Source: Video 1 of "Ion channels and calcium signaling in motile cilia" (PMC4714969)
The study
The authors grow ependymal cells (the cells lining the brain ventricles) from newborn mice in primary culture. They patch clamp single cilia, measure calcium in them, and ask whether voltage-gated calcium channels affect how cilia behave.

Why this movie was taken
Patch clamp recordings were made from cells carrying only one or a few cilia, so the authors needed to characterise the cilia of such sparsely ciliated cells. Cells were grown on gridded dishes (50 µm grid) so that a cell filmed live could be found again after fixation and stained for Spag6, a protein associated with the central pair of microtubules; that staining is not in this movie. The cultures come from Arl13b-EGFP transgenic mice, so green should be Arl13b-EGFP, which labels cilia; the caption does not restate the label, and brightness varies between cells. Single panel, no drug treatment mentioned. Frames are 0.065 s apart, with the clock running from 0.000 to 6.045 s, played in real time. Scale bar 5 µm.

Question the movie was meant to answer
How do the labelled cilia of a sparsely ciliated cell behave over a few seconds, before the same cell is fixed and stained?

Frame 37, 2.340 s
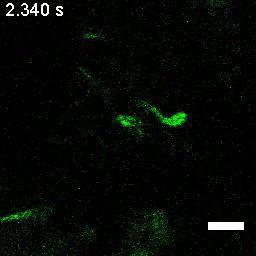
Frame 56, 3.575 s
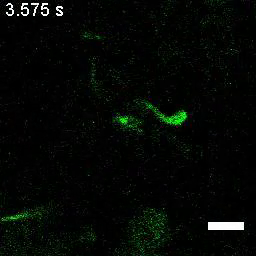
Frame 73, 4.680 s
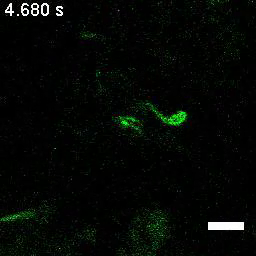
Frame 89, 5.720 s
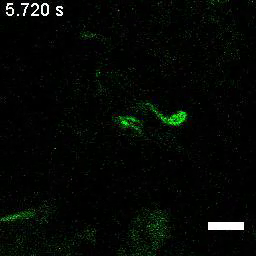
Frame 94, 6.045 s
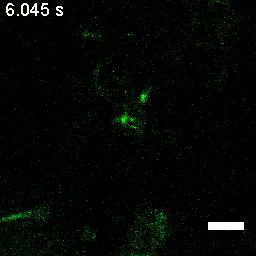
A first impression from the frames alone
The last third of the clip is a four-image loop, so only about 3.9 s of ciliary behaviour is independent. The kymograph is irregular up to about frame 61, then becomes an exact four-frame pattern to the end. The contact sheets agree: frames 62, 70, 78, 86 and 94 look identical, as do 59, 67, 75, 83 and 91, including single noise specks. Three cilia and detector noise cannot all recur exactly, so these are duplicated images. Anyone measuring beat rate or synchrony from the full clip would get a false, perfectly regular rhythm of 0.26 s shared by all cilia. The background describes 6.045 s of real-time recording and mentions no loop. Why the clip was extended is unknown; export padding is a guess.

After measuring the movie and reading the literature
Last third of cilia movie repeats four frames
The last 39 of this movie's 100 frames repeat four earlier images under a running clock, so only the first 3.97 seconds show independent ciliary movement.

First, what could not be done: the raw recording is unavailable, so why images were repeated is untested. That they were repeated is clear.

This movie shows a few Arl13b-EGFP cilia on a sparsely ciliated ependymal cell, filmed before the cell was fixed and stained for Spag6. The first reader said that its last third is not a recording of beating but four images played over and over. In 39 of 39 frames from 62 to 100, both the whole picture and the speckle in an empty area match one of frames 58-61. None of 1,830 pairs among frames 1-61 does so. The speckle is decisive. A cilium may beat regularly, but detector noise cannot: simulated perfect periodicity with fresh noise gave a background correlation of 0.058, while the movie gives 0.957, as a compressed copy of one frame would. The printed clock still advances, to 6.435 s, so I infer that the images were repeated before the clock was stamped.

The claim needs correcting in detail. The copies run to frame 100, not 94, and are near-identical rather than pixel-exact, as lossy coding would leave them. Independent content is 61 frames, or 3.97 s.

Two supporting arguments are weaker than they look. Fluorescence is flat during the loop, but the decline just before it is marginal (p=0.057 for the blob, frames 31-57), so bleaching adds little. The loop does force an exact common period of 0.26 s on every cilium, with 98-100% of power at 3.85 Hz and its harmonic. Yet one of three ciliary boxes already peaked at 3.85 Hz in frames 1-40, and the faintest has most loop power at 7.69 Hz. The exact shared regularity is false; a rhythm near that rate is not wholly foreign to the cell.

The genuine part is also a poor record of beat rate. It has about 15 frames/s, whereas the paper reports 5.75-18.5 Hz in standard saline and two- to threefold slower beating in sparse cells. A frame-rate study advises at least 150 fps.

The paper's other two movies show no such loop, 0 of 2. The passages I read mention none, and beat frequencies came from separate 100-200 frames/s recordings. Figure 1D, the matching figure, is a fixed stain. I see no published measurement that rests on the repeated frames. Frame duplication is a described class of video alteration. What remains is a note to anyone reusing this one file: stop at frame 61. The first 61 frames still show that these cilia move, which is what the movie was for.

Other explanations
1. True beating phase-locked to the scan. FOR: the second ciliary box already has its top peak at 3.85 Hz in frames 1-40. AGAINST: empty-background noise cannot phase-lock; simulated perfect periodicity with fresh shot noise gives background r 0.058, against 0.957. Below 0.005.
2. Codec or decoder fault. AGAINST: new clock on each frame and a clean 4-cycle for 39 frames. About 0.02; the original bitstream was not examined.
3. Fixed-pattern or frame-locked noise. AGAINST: absent in frames 1-61, and it would not repeat cilia. Below 0.005.
4. Acquisition-buffer fault as the cause of the duplication. Untestable here; nothing read in the Methods points to it. About 0.1.

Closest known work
PMC13558592 (opened), nearest: describes frame duplication as a known class of video alteration found by frame similarity. Same kind of event; differs in being about general video. What is left as new is only the note that this file has it.
PMC4941872 (opened): classifies duplicated images in biomedical figures; its passages concern panels in figures said to show different experiments, not frames within a movie.
PMC9178357 (opened): ependymal beat frequency is impaired in 30 and 60 fps movies and at least 150 fps is advised. Same caution for reuse, from sampling rather than repeats.
PMC4714969 (opened): source paper, silent on the loop.

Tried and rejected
The raw acquisition file and metadata, the decisive test of cause, could not be obtained. Earlier copies within frames 1-61: none of 1,830 pairs. Same fault in Videos 2 and 3: none. Positive control: JPEG copies of frame 20 detected (background r 0.96-0.99 at quality 80-95, but 0.71 at quality 40, so heavily compressed copies could be missed); negative control: simulated true periodicity r 0.058. Dropped from my first report: that bleaching clearly stops at the loop, and that all cilia gain a new, dominant 3.85 Hz line; a check supports neither in that form.

